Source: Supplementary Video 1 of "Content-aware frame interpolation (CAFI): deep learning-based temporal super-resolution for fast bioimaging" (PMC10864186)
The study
The authors adapt two deep learning networks, DAIN and Zooming SlowMo (ZS), to predict missing images between consecutive microscopy frames, and compare them with classical interpolation.

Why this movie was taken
It demonstrates temporal interpolation on a public point-scanning confocal dataset (Fang et al.) of fluorescently labelled mitochondria, in U2OS cells according to the paper. It is an edited comparison with title cards; the first reads "2x temporal CAFI (DAIN)". In the last frame the upper panels are Input, iCAFI (DAIN; iCAFI means repeated interpolation) and Ground Truth (GT), in grey. The lower panels overlay GT (green) with Input or with iCAFI (magenta); matching signal appears white. Magenta and green are therefore image versions, not two markers. A clock is printed in each panel (01:35 or 01:36 in the last frame; its units are not stated). Input may show a different time from the other panels. Scale bars 5 µm (full view) and 2.5 µm (zoomed view). The layout of the sections in between is not known.

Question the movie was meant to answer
How closely do the input and the network-predicted frames match the real images of the mitochondria, and where do they differ?

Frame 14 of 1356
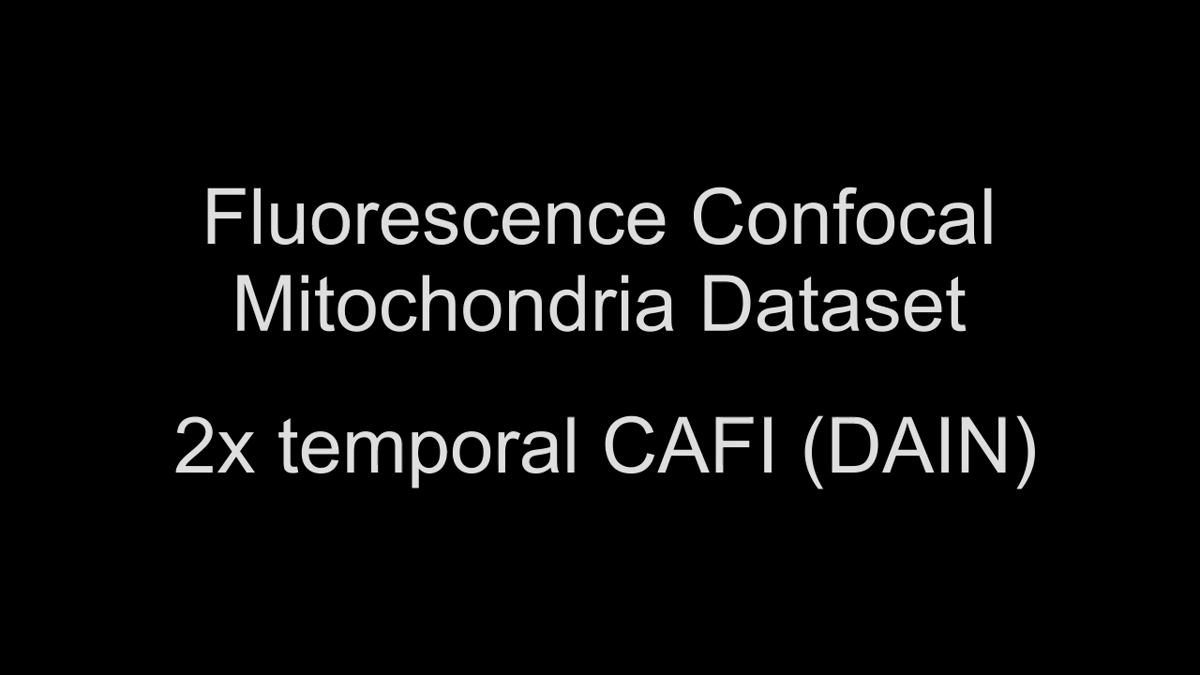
The system is the mitochondrial network of U2OS cells, a flat human osteosarcoma line whose thin periphery suits confocal imaging of single organelles. Each mitochondrion is a double-membraned tubule, usually a few hundred nanometres wide, that makes ATP and buffers calcium. From other work in mammalian cells, kinesin and dynein carry mitochondria along microtubules, while actin and ER contacts help to anchor or constrict them. DRP1 divides the tubules, and mitofusins and OPA1 fuse their outer and inner membranes, so the network keeps remodelling and mixing its contents.

These processes run at different speeds. A tubule may wriggle or drift for a long time, yet be pulled abruptly or divide within seconds. Interpolation should therefore work best where mitochondria move smoothly and by little between real images, and should probably fail where a tubule jumps, leaves the focal plane, divides or fuses, because the neighbouring images do not specify its path or the moment of the event. The movie tests this by comparing predicted with real images, first with one missing frame restored between each pair (2x).

No cell is visible yet: this frame is a title card naming the dataset and the DAIN network, so the mitochondria's starting shape and motion remain unknown.

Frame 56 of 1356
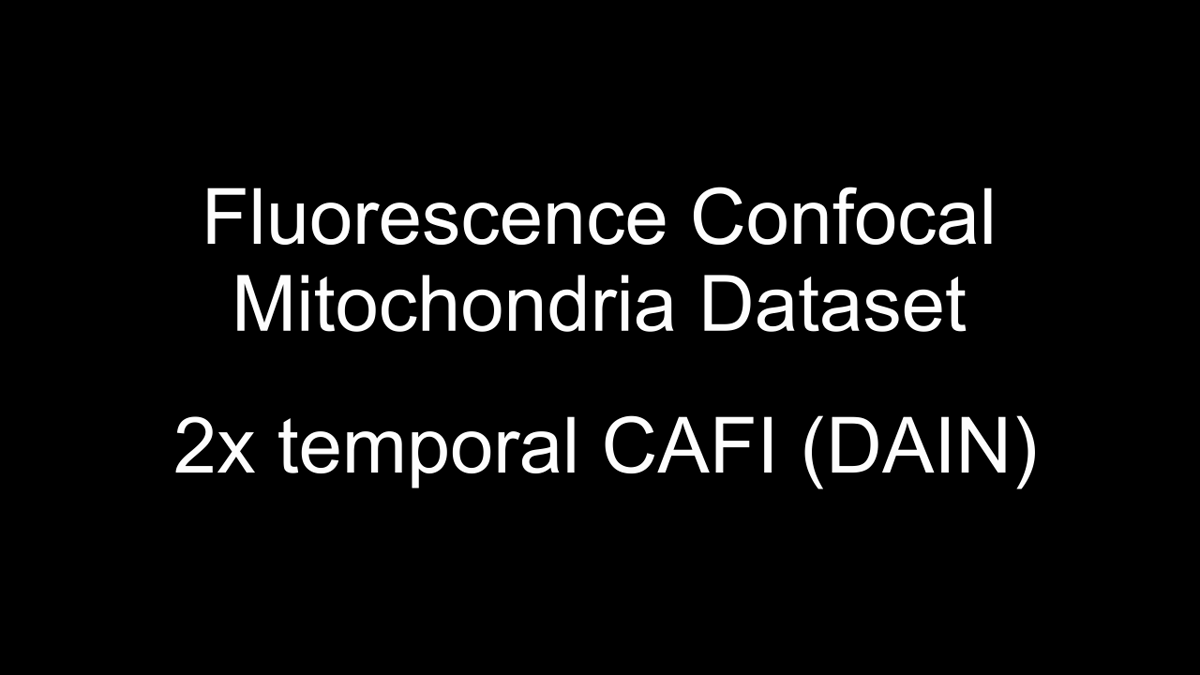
The mitochondria have still not been shown, so this interval says nothing about their shape, movement, fission or fusion. The same title card is on screen and its lettering has only finished fading in, an editing effect and not a change in fluorescence. No biological time can be counted across these frames, because the cell's own clock has not appeared.

The expectation from the first note therefore stands untested: slowly drifting tubules should be predicted well, and abrupt pulls, divisions or fusions probably poorly. With 2x interpolation only one real image is missing between each pair, so a mitochondrion has little time to move unseen. This should be a fairly gentle test, unless the organelles shift by more than about their own width between the images the network receives.

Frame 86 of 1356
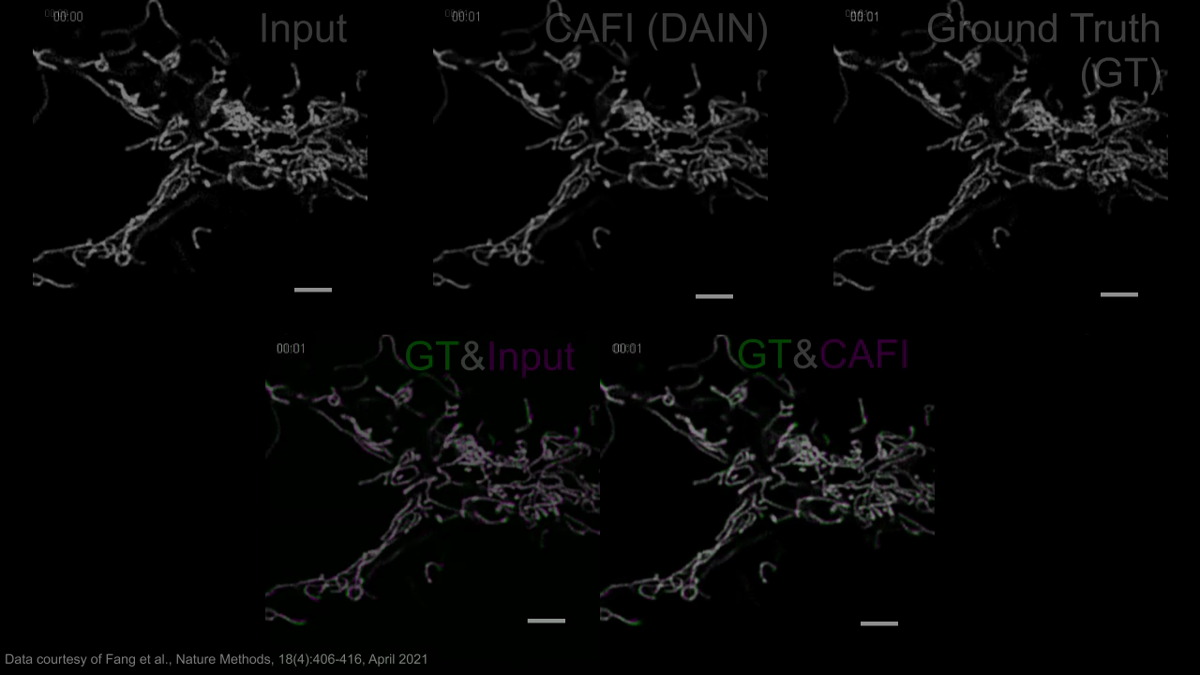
The mitochondria appear for the first time as a branched, partly connected network, the form expected when fusion and fission are roughly balanced. Long tubules run side by side along two arms, probably on microtubule bundles, and converge on a dense tangle that may lie nearer the cell centre. Small loops and rings and a few isolated short tubules lie among them. The fainter tubules are probably partly out of the confocal plane.

The Input still shows 00:00 while the real image is at 00:01. Their overlay has thin mismatched edges along many tubules, so most have shifted by less than about their own width, consistent with gentle drift or wriggling. The predicted image overlaps the real one better, with small mismatches left, mainly in the tangle and at some short tubules. This first pair supports the view that 2x is a gentle test, but one time point, still dimmed by the fade-in, cannot show fission or fusion.

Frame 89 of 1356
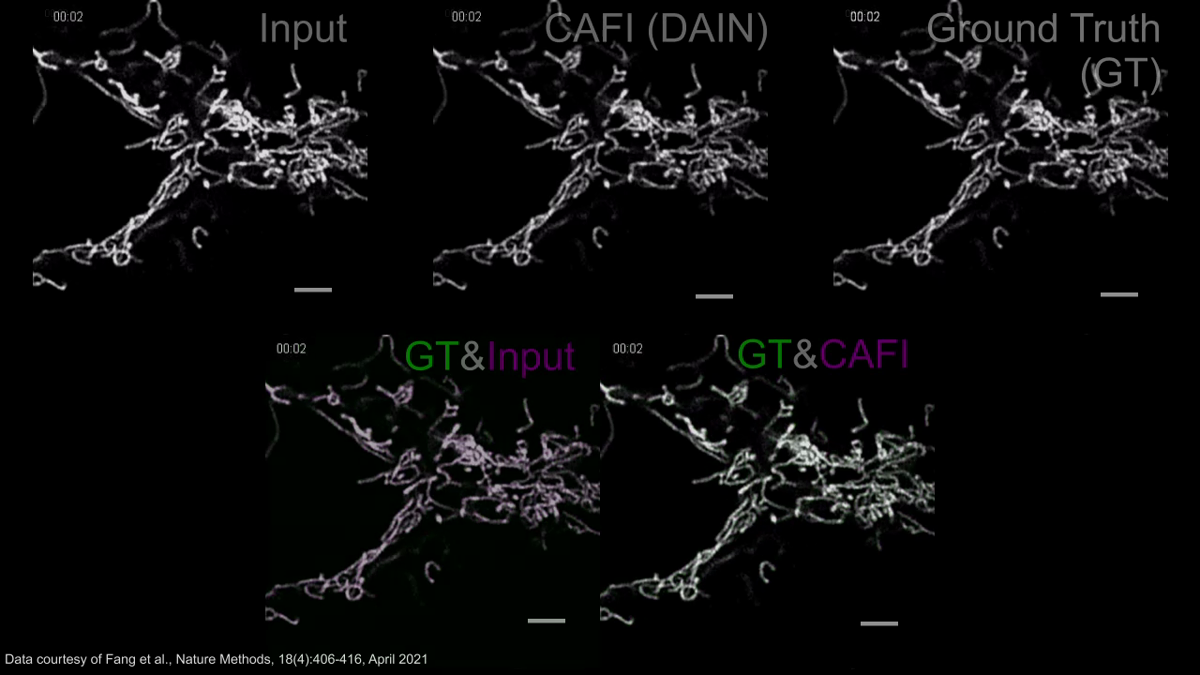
The network keeps its architecture while individual tubules flex, so over two clock steps the mitochondria move without visibly dividing or fusing. The long parallel tubules, the ring near the end of the lower arm and the dense tangle all persist. The clearest change is in a short, isolated mitochondrion beside the lower arm: between the Input images at 00:00 and 00:02, its free arm bends inward, turning an open hook into a tighter curve. A short tubule with no visible neighbours to hold it probably flexes readily under cytoskeletal forces or thermal agitation, though tilting out of the focal plane could also shorten its arm. The overall brightening is the fade-in, not a change in the mitochondria.

All panels now read 00:02, and the coloured edges in the Input overlay have largely gone. That supports real motion as the cause of the earlier mismatch. The good match at this step is probably between copies of the same real image, so it says little about prediction.

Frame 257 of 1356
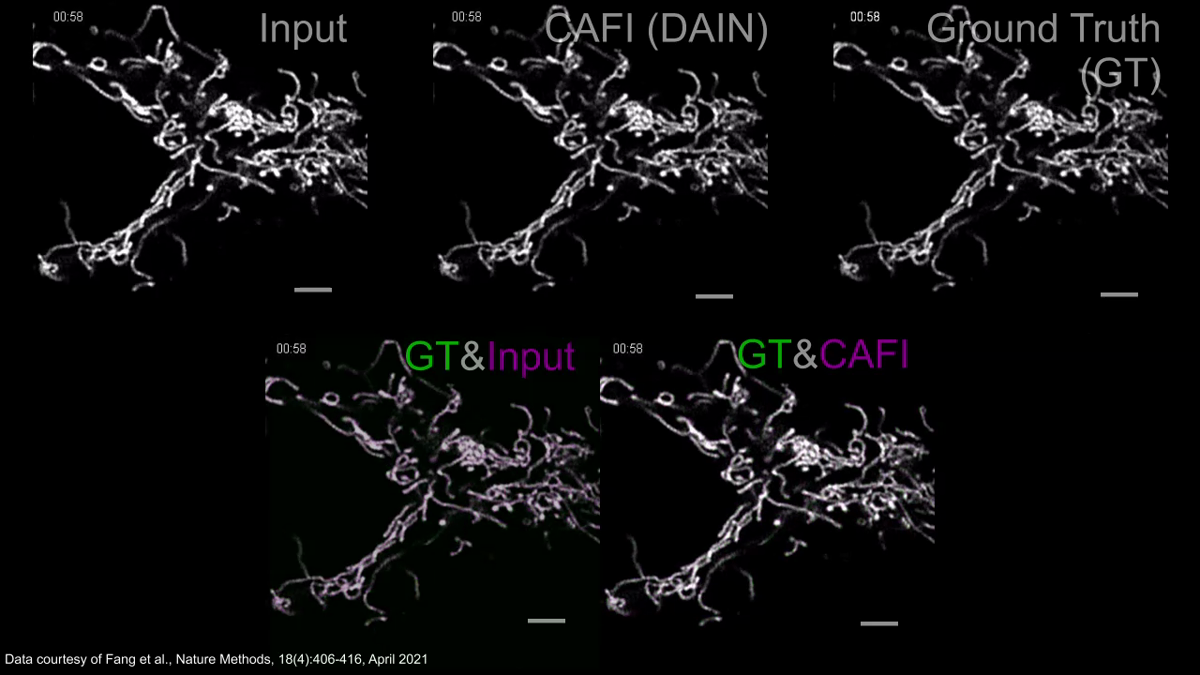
The mitochondria remodel steadily between 00:02 and 00:58 while the cell keeps its two-armed layout, so the tracks and anchors holding the network probably persist as individual tubules shift on them. Tubules curl into a loop at the tip of the upper arm, and those at the end of the lower arm gather into a compact coil. From 00:15 a very thin, straight tubule grows out of the dense side, at first by about 1–2 µm per clock step, reaches furthest near 00:22, then visibly shortens and folds back by 00:27. In other cells KIF5B pulls such tubules out along microtubules before they retract (PMC7478960). The isolated hook is still curled at 00:10 but nearly straight at 00:11. It then lies across a faint tubule and looks three-armed, until a branched mitochondrion leaves between 00:34 and 00:35 and the faint tubule stays behind as an arc, so part of that shape was an overlap or brief contact.

Prediction and real image match at even times, supporting copies, but show mismatched edges at 00:21 and 00:49. At 00:11 the prediction breaks up the hook, and at 00:35 it omits the departing mitochondrion, so 2x fails when a mitochondrion jumps.

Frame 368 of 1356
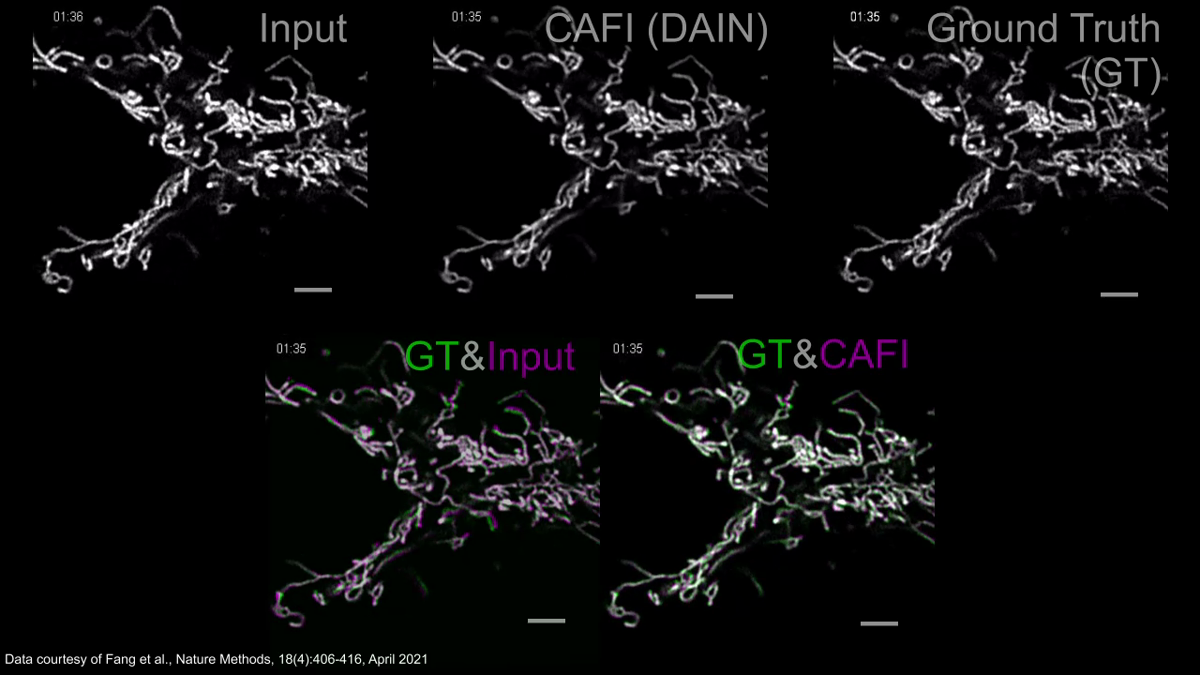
The network keeps its two-armed layout while its free ends are remodelled, which fits stable tracks carrying flexible tubules. The coil at the lower arm's end unwinds by 01:17 into an extended tubule with a curled tip, and the upper arm's loop opens into a fork by 01:09. Beside the lower arm, a hooked tubule folds into a small closed loop by about 01:32. The isolated three-armed mitochondrion closes into a small loop with a tail, perhaps by folding or end-to-side fusion. From another side of the dense region than before, a thin, straight tubule already reaches out by 01:06 and stays straight to 01:16; its tip then bends, sharply by 01:21, and it remains folded at 01:35. In other cells kinesin pulls such tubules along microtubules, so loss of tension probably explains the fold. The arc beside the lower arm shortens, shifts and finally fades, either by retraction or by leaving focus.

At 01:35 the prediction corrects much of the displacement seen against the overlaid Input, which is still the 01:34 image although the Input panel shows 01:36. The real arc remains brighter than predicted. Its neighbouring images probably cannot specify such a brief focal or shape change, even at 2x.

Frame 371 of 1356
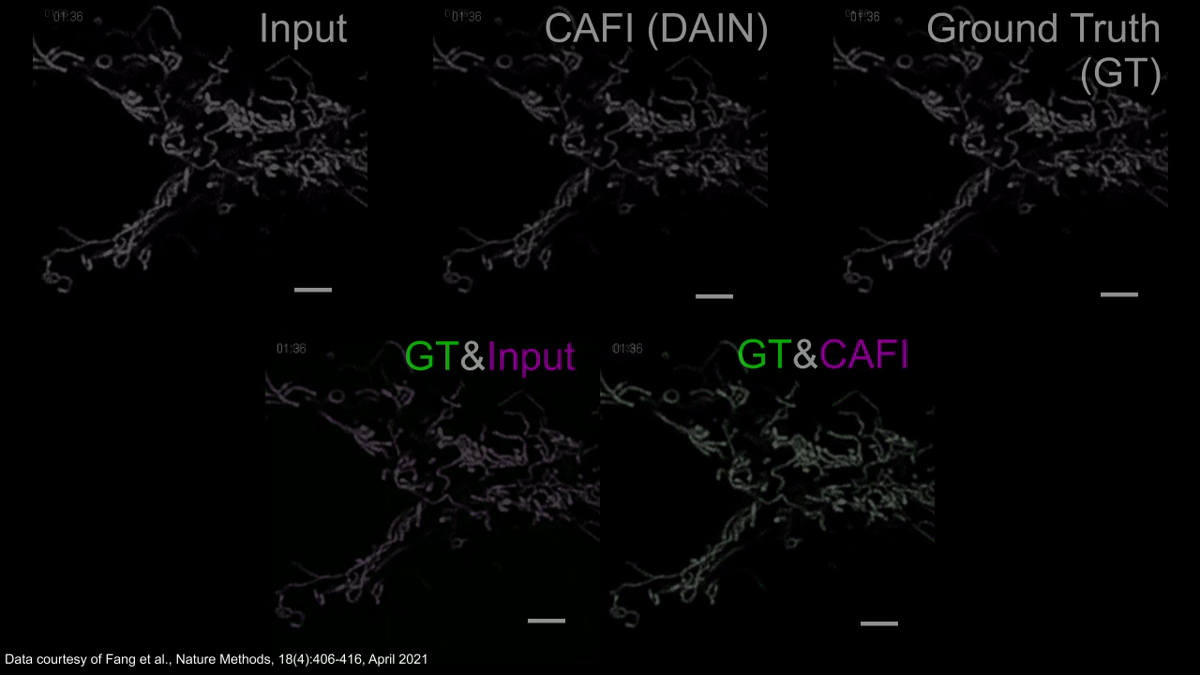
Over this last clock step the mitochondria only flex slightly: the real image moves from 01:35 to 01:36, and the two arms, the dense tangle, the small rings and the folded tubule all keep their form. I see no division or fusion. The Input panel already showed 01:36, and its tubules lay close to the real 01:35 positions. The mismatched edges along the upper arm's tubules and the short branched mitochondrion above the tangle have gone because the overlay now pairs two copies of 01:36. At 01:35 it paired the real image with the 01:34 Input, so those edges marked real displacement, of up to about a tubule's width, over the step before this one. Such small shifts probably reflect cytoskeletal jostling rather than sustained transport.

The prediction also matches at 01:36, as expected if even frames are copies, so this adds no test of it. The mitochondria darken everywhere together within a frame or so because the sequence fades out; this is neither bleaching nor loss of the label, and it leaves the faint arc beside the lower arm too dim to follow.

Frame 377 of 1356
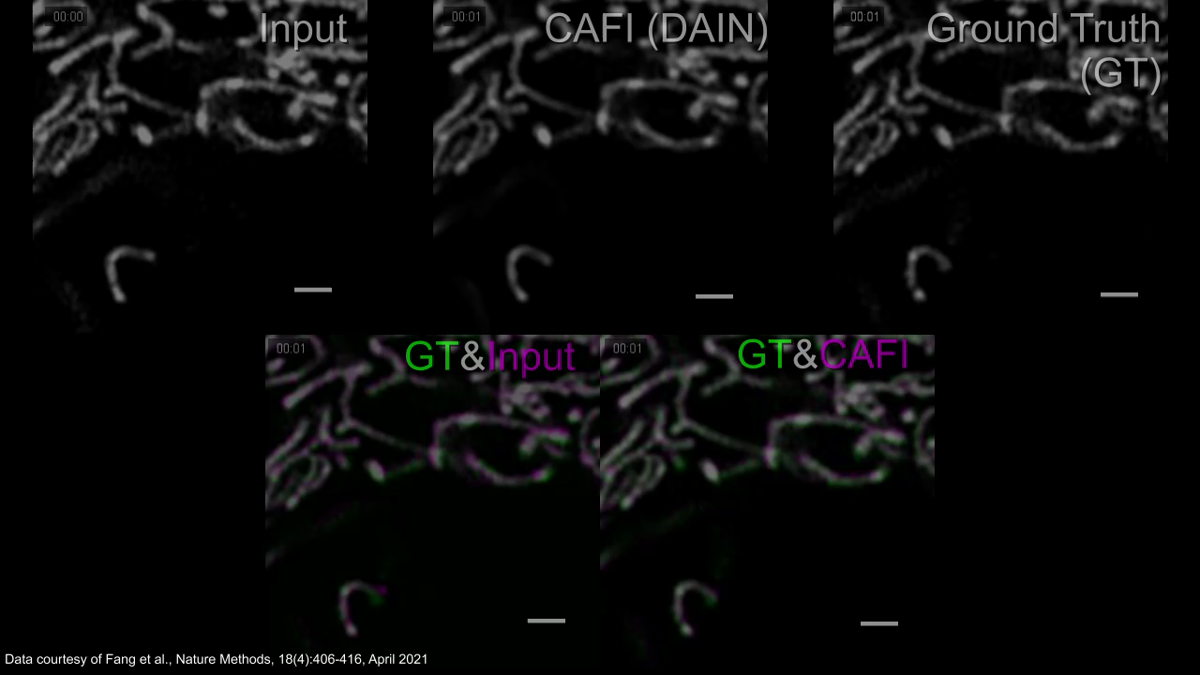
The mitochondria are back at the start of the recording, now enlarged, so the clock's jump from 01:36 to 00:00 is a replay and not a biological change. The closer view resolves branched tubules joined at a three-way junction, a thin tubule linking that junction to a large loop, and a compact coil nearby. An isolated hook below them is probably the one described earlier. Between Input at 00:00 and the real image at 00:01, its free arm curls inward while its stem stays almost in place, so much of the bend occurs within one step. This fits a flexible tubule held more firmly at one end, although tilt remains possible.

The prediction recovers only about half of the curl and leaves the arm too open, as expected if the bending was not uniform in time. The faint, probably out-of-focus tubule between the network and the hook keeps a similar overall brightness but is drawn as a smooth arc, whereas the real one is broken into patches, so the network probably invents a regular path for weak signal. I see no fission or fusion.

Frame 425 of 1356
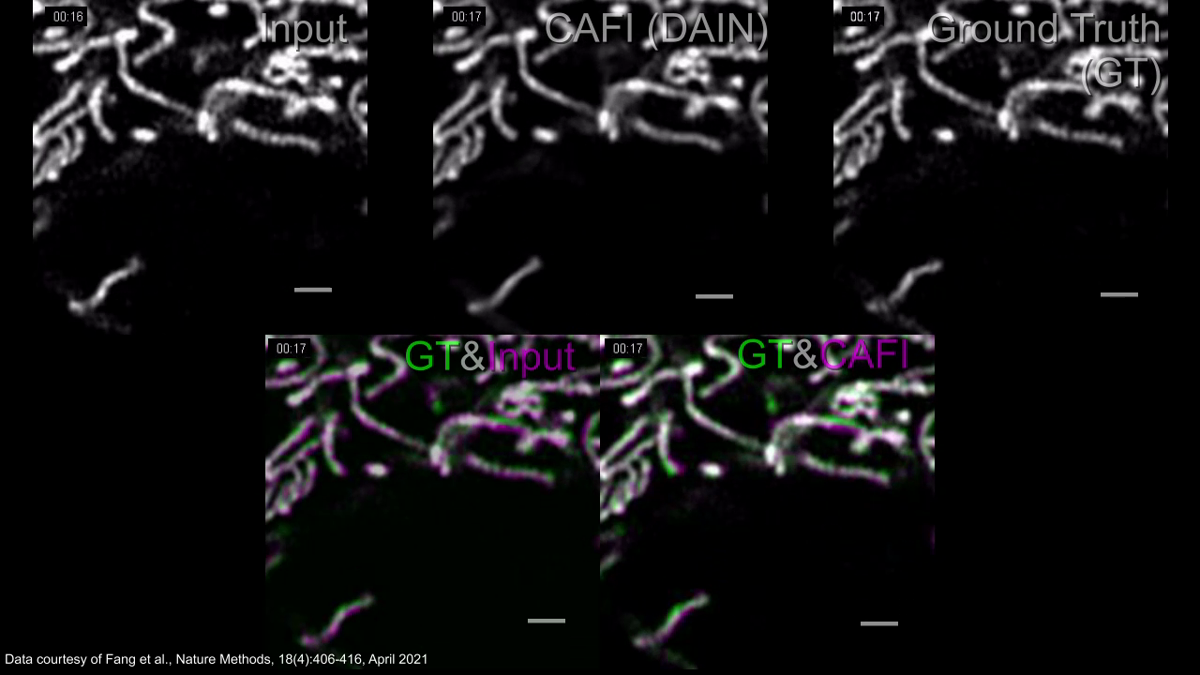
The isolated mitochondrion is highly flexible and moves unevenly. It curls from a hook at 00:04 into an almost closed ring by 00:07, stays curled to 00:10, is nearly straight one step later at 00:11, and bends into a shallow S by 00:17. The straightened tubule is clearly longer than the ring was wide, so real uncurling explains this better than a ring tilting edge-on. A motor pull or released bending tension is probably responsible.

In the network, the link from the junction persists, but the loop's lower arc ends short of its corner from 00:03. A tail at that corner shortens by 00:08, reaches out again as a thin, straight tubule from 00:10 to 00:13, and is a stub by 00:15. Repeated extension and retraction fit this better than simple recoil of a cut end. A small bright mitochondrion below the link loses its visible connection, and a side branch looks separated by 00:15; fission could explain these gaps, but thin bridges may leave focus.

At 00:11 the prediction breaks the uncurling mitochondrion into blurred fragments. At 00:17 it makes the S slightly too straight and dims a faint spot above the loop, so rapid bends and dim mitochondria are poorly recovered.

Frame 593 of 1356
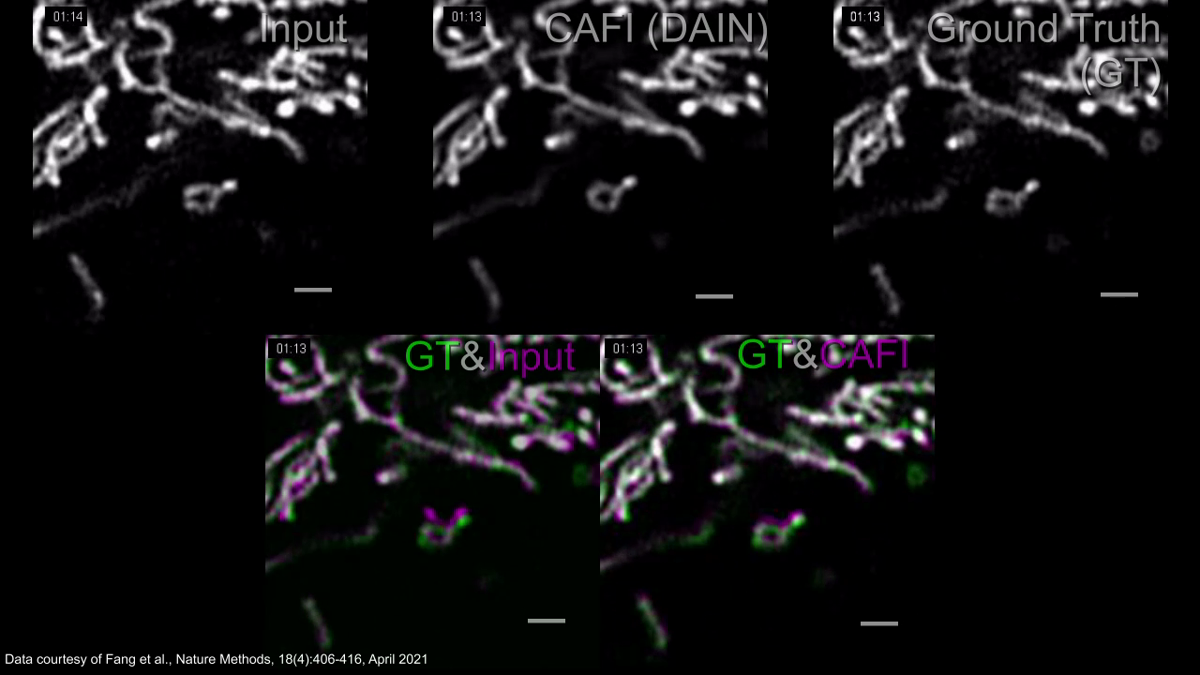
The network rewires while keeping its three-way junction. The loop's freed lower arc reaches the link from the junction by about 00:48; the loop's upper side lets go over the next few steps and ends freely by 00:53, leaving one long tubule. Fusion followed closely by fission would explain this exchange, and other work places both machineries at the same ER contacts (PMC9725753). Close alignment is possible, since no mixing of contents is measured.

A short rod crosses the link at 00:18–00:20 and wanders below it, touching the loop's tail at 00:32–00:34; probably the same rod touches the branched mitochondrion at 00:36–00:42 and the tail again from 00:45, as brief contacts without lasting merger. The Y at the hook's site comes apart between 00:34 and 00:35: a three-armed mitochondrion moves off toward the network and a thin tubule remains, so the two had only crossed or touched. The three arms fold together by 01:04 and form a ring with a tail by 01:13, favouring folding, perhaps with tip fusion.

At 00:35 the 2x prediction omits the departing mitochondrion entirely. At 01:13 it places the ring partly off its real position and misses a faint small ring near the network, again exposing uneven motion and brief, dim signals.

